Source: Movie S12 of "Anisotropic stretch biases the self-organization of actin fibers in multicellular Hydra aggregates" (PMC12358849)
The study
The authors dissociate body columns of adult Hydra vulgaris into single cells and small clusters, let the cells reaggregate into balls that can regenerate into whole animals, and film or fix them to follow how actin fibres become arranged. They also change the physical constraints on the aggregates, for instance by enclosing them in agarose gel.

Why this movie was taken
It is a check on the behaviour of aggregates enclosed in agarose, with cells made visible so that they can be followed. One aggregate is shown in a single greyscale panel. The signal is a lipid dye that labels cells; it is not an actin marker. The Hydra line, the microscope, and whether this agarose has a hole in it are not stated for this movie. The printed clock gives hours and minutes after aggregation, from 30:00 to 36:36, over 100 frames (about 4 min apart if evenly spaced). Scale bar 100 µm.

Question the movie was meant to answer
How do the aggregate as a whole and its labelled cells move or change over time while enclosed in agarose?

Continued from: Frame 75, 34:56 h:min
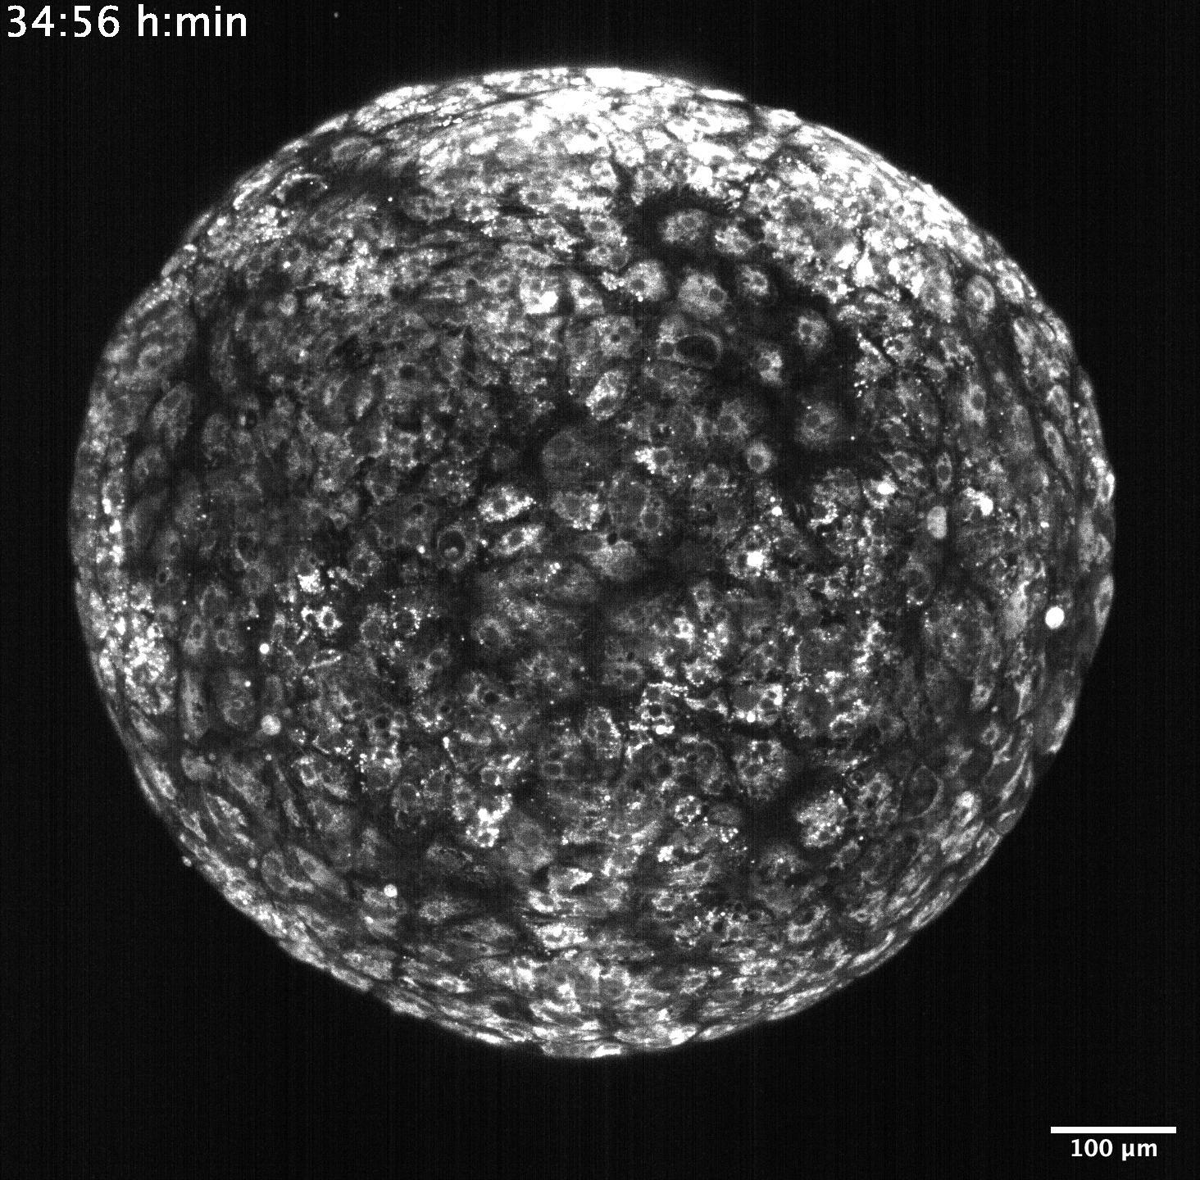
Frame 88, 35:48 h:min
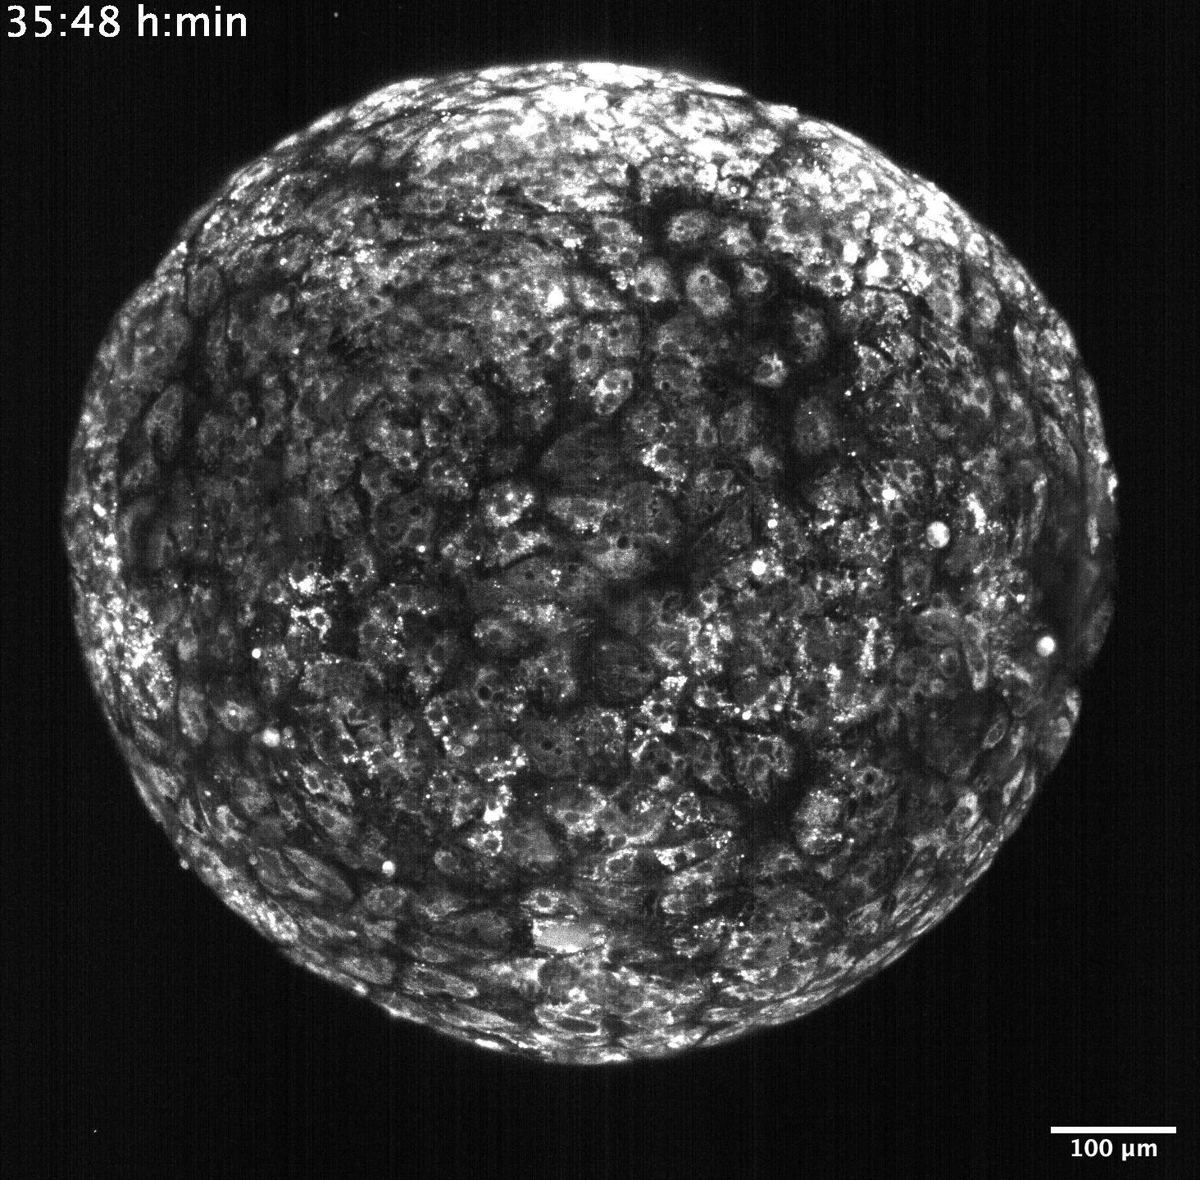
The aggregate inflates by another 1% or so in diameter, again unevenly, and reaches its largest size at about 35:44, roughly 7% wider than at 30 h. The rim advances about 2 to 6 µm on most sides but little on the flank near the persistent bright body. From about 35:40 a smooth dark patch opens just inside the rim there, above a shallow notch, and by 35:48 it is about 45 by 120 µm and the rim beside it has begun to fall back by several micrometres. The sheet may be thinning or being pulled apart at this spot, though a deep furrow or loss of focus would look similar. In other Hydra spheres, focused stretching of one patch precedes a rupture hole (PMC11925399).

The isolated cells beside the bright sector keep their order, still arguing against rotation. One of them holds a large dark vacuole, about 20 µm across at 35:16, that collapses by about 35:28 while the cell itself stays in place, as if it emptied or sank out of focus. Near the centre, a rounded cell elongates obliquely, as if stretched or spreading.

The persistent bright body first moves back slightly, then travels along the flank, ending about 23 µm from its start at the lower end of the dark patch. The elongated body nearby rounds up by 35:12 and stays round, so the squeezing suggested earlier was at most temporary. The ringed body near the centre is no longer evident, leaving engulfment unresolved. A broad, smooth cell appears toward the lower pole by 35:32, perhaps rising into the imaged layer.

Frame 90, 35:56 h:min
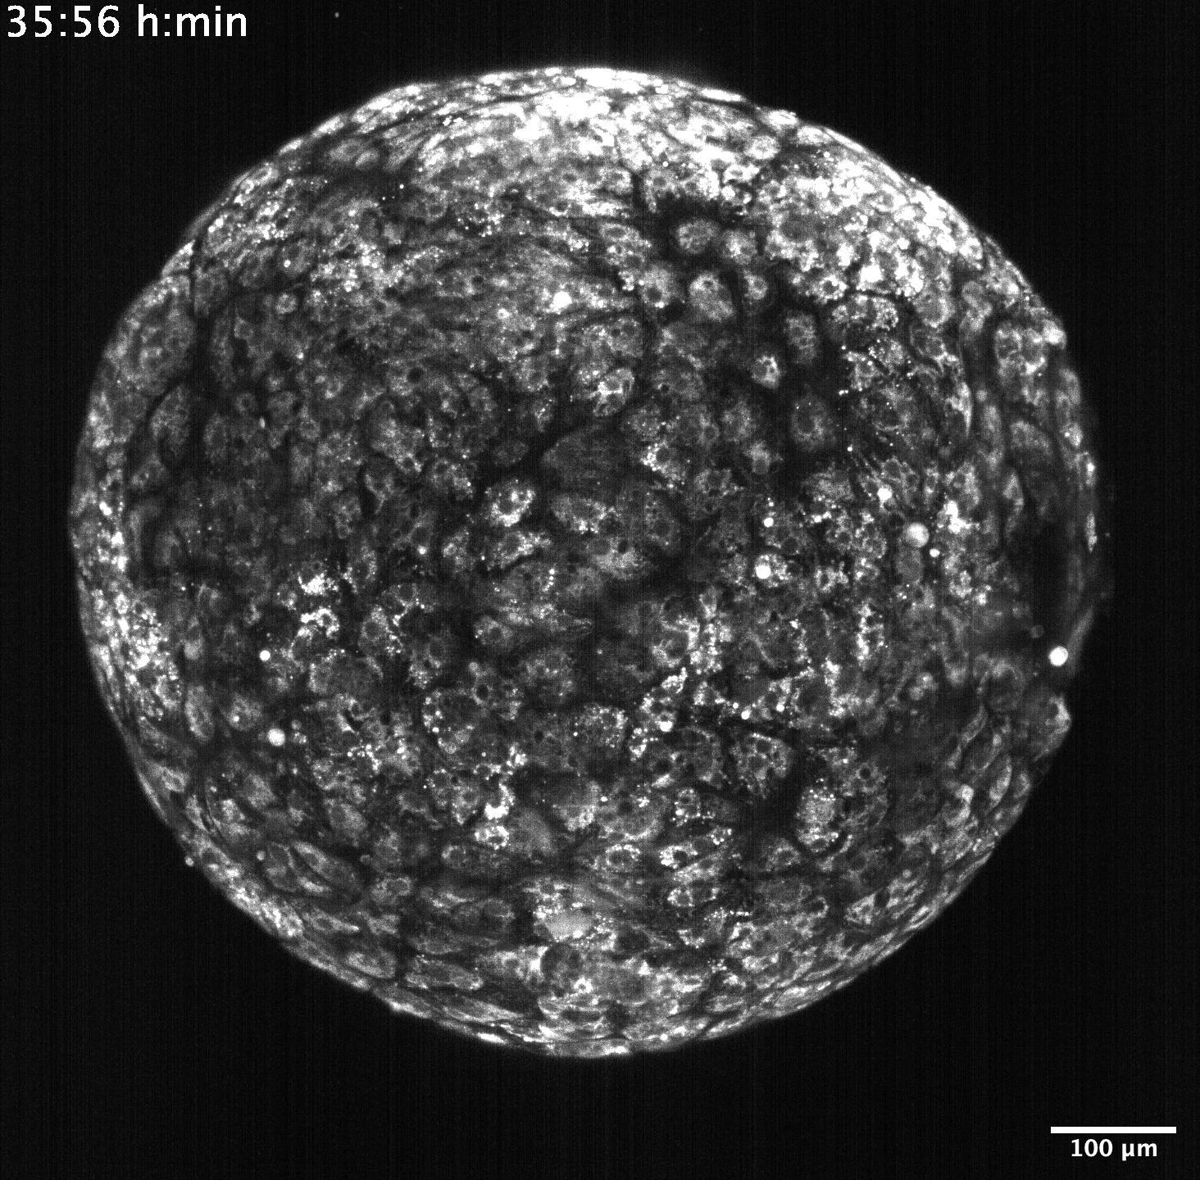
The aggregate shrinks while its notched flank comes open, the first clear reversal of its slow inflation. The dark patch there enlarges to about 50 by 120 µm and becomes darker than any seam elsewhere in the tissue, close to the empty background, with a thin band of tissue still crossing its outer side. The sheet has therefore probably parted into the cavity, although outflow cannot be seen. Diameter falls by 1 to 2% in 8 minutes while the speck in the gel stays put, erasing about an hour of growth. The rim moves in by about 3 to 6 µm around most of the ball and by roughly 10 to 15 µm at this flank, where neighbouring cells narrow into curved folds. In other Hydra spheres, rupture holes that release cavity fluid form when muscle contraction acts on an inflated sheet (PMC11925399), so contraction may have pulled this site open; the lipid dye cannot show it.

The isolated cells beside the bright sector draw slightly closer without changing order, so the sheet is relaxing rather than rearranging. The persistent bright body moves about 13 µm outward and sits at the lower lip of the gap. Small pale round bodies appear in the gap and just outside the rim, probably cells or fragments shed there. A round body nearby shifts about 16 µm inward, probably carried by the folding sheet.

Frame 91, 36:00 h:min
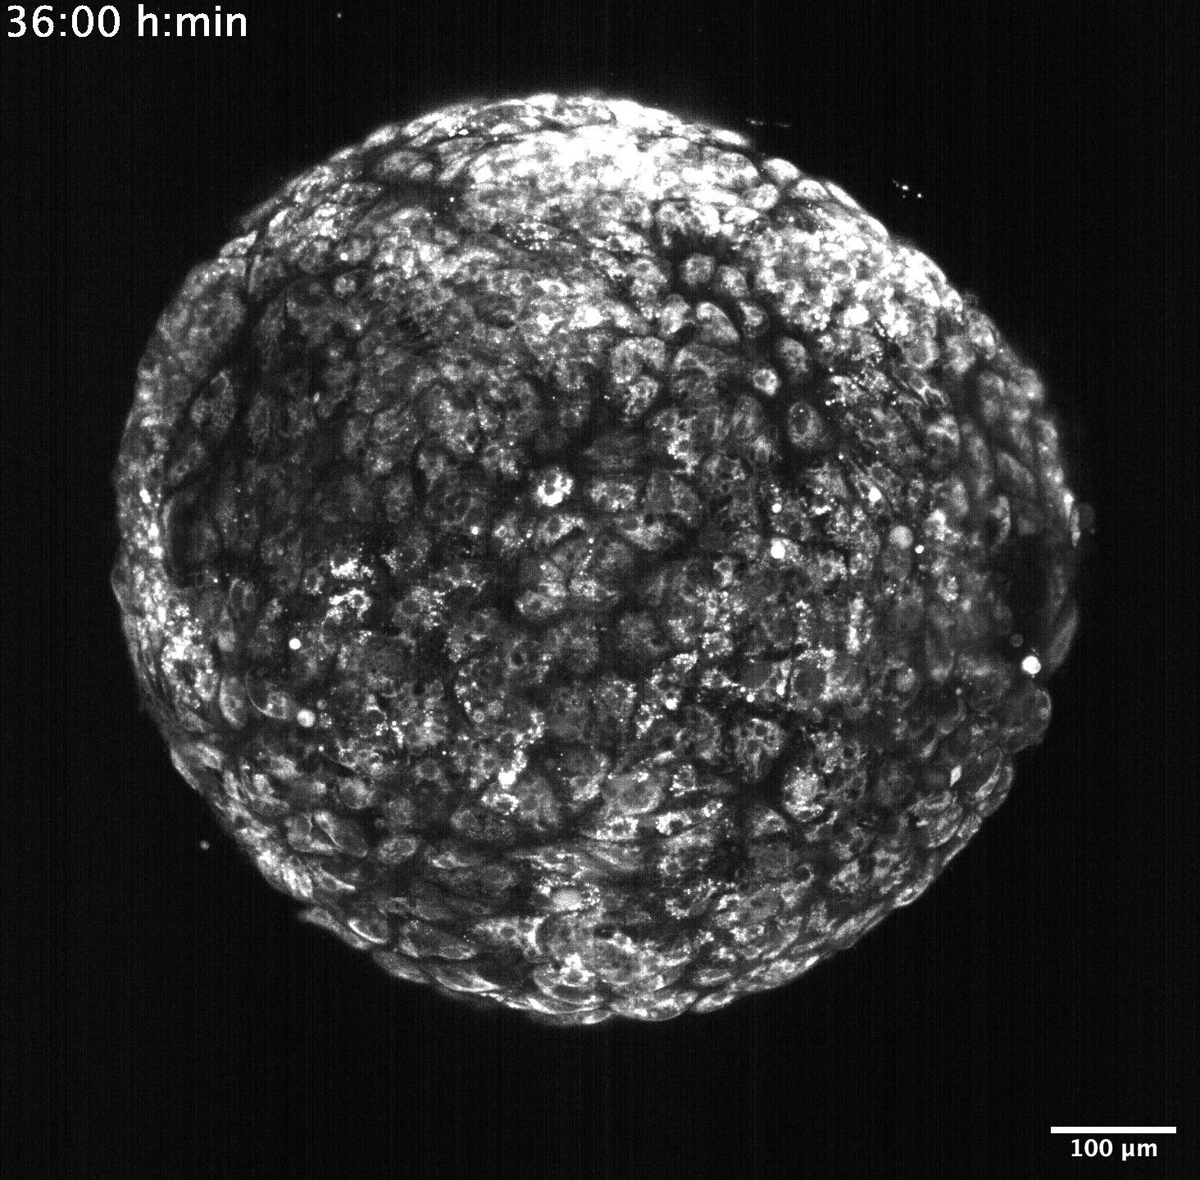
The aggregate deflates abruptly: its diameter falls by about 6 to 7% in 4 minutes, several times faster than just before, taking it slightly below its size at 30 h. The distant gel speck barely moves while the rim retreats by about 15 to 40 µm, least at the notched flank. Cells move inward from all round toward a point near the isolated cells beside the bright sector. If depth shrank equally, nearly a fifth of the volume was lost, which favours escape of cavity fluid through a rupture, driven by recoil of the stretched sheet and perhaps muscle contraction. The dark gap at the notched flank, still about 50 by 100 µm, is the likely outlet, though no outflow is resolved.

The isolated cells beside the bright sector keep their order but draw closer, and cells at the rim bulge into scallops, as if a stretched epithelium has slackened. New specks lie near the former rim by the bright sector, probably shed fragments left behind on the gel. The persistent bright body moves about 20 µm inward with the lower lip of the gap, so the edge of the opening carries it.

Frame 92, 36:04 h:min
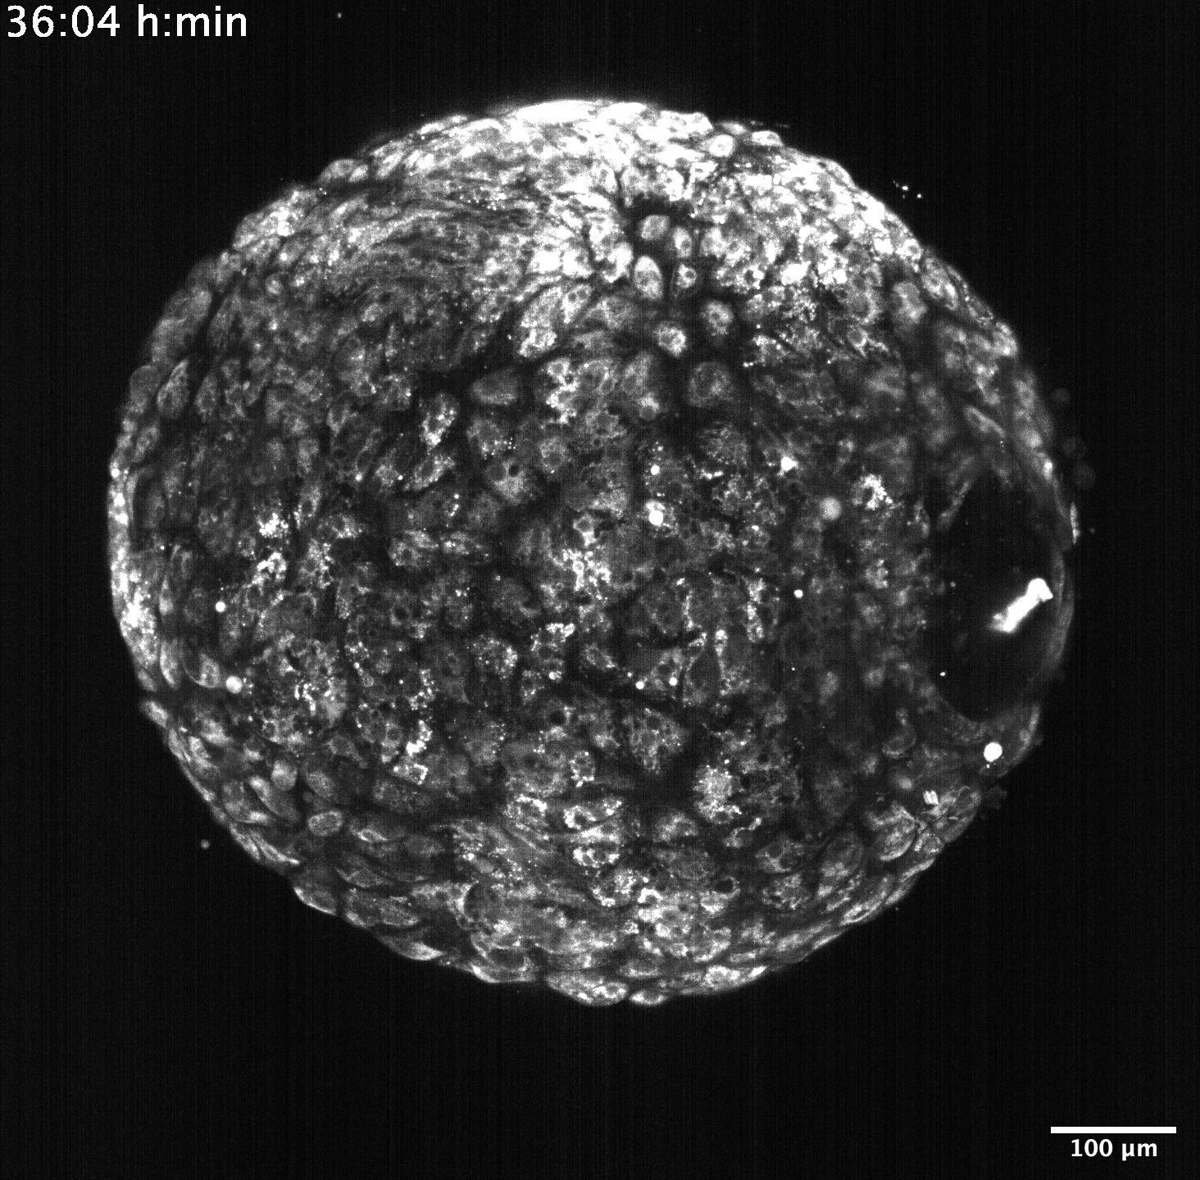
The opening at the notched flank widens and turns toward the viewer. The dark gap grows about fourfold in area, to roughly 105 by 190 µm, with a thin band of tissue still spanning its outer side. Its interior is nearly as dark as the empty background and its rim is smooth, so it is probably a hole into the cavity rather than a fold. A bright rod about 50 µm long lies within it and may be debris; its identity is uncertain.

Cells facing the viewer move about 100 µm away from the gap at the centre and about 40 to 50 µm toward either flank, while specks in the gel stay fixed. The persistent bright body moves about 75 µm along the flank with the gap's lower edge. Greatest movement at the centre of the face is what a rolling ball shows, and such a roll would carry a hole at the rim toward the viewer, so part of the apparent widening is probably a change of view. Muscle contraction and elastic recoil may also pull the lips apart. Width barely changes and height falls about 2%, so the fast deflation is largely over. The isolated cells beside the bright sector keep their neighbours, while tissue nearby forms curved streaks, suggesting shear without extensive junction loss. The ball can thus move far inside its gel.

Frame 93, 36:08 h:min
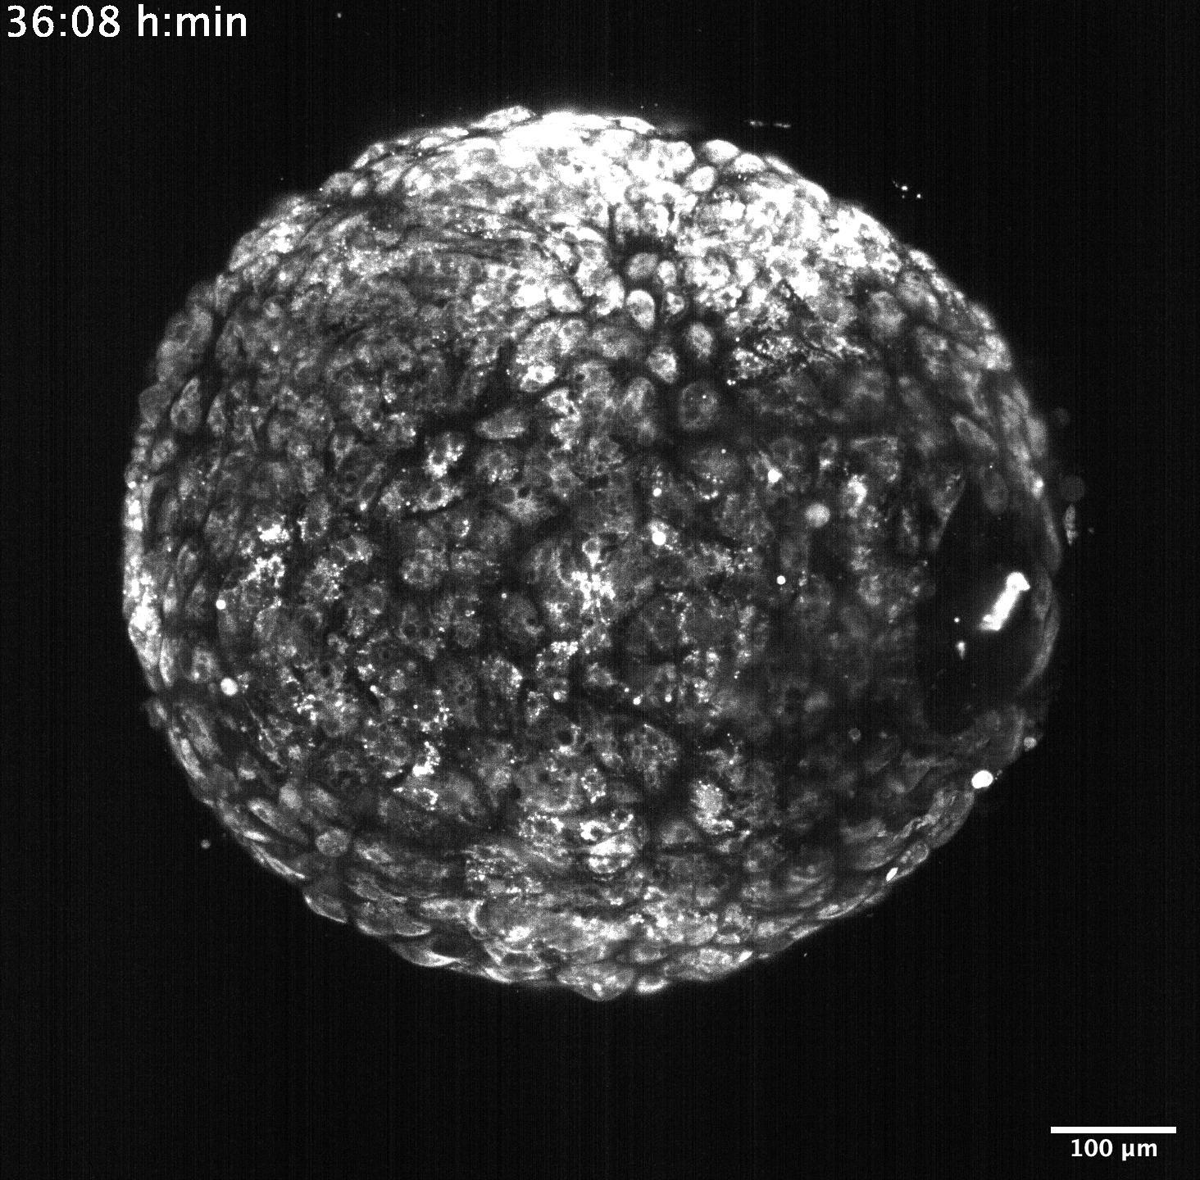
The aggregate keeps losing size, but more slowly: its width falls by about 2 to 3% and its height by about 1% while specks in the gel stay put. The dark gap remains open at about 110 by 210 µm, so there is no sign of wound closure yet. Its persistence favours a real opening over a passing fold, and continued leakage of cavity fluid with recoil of the sheet would explain the shrinkage, though no outflow is resolved. The rod inside only tilts and shifts, as loose debris might.

Cell displacement has also slowed, to roughly 10 to 30 µm. The isolated cells beside the bright sector move about 25 to 30 µm toward the aggregate's centre in the same order, and more cells appear at the rim behind them, suggesting the intact sheet is rolling as well as contracting. Cells near the gap still edge away from it, while those on the opposite flank barely move. The persistent bright body slides another 25 µm along the flank.

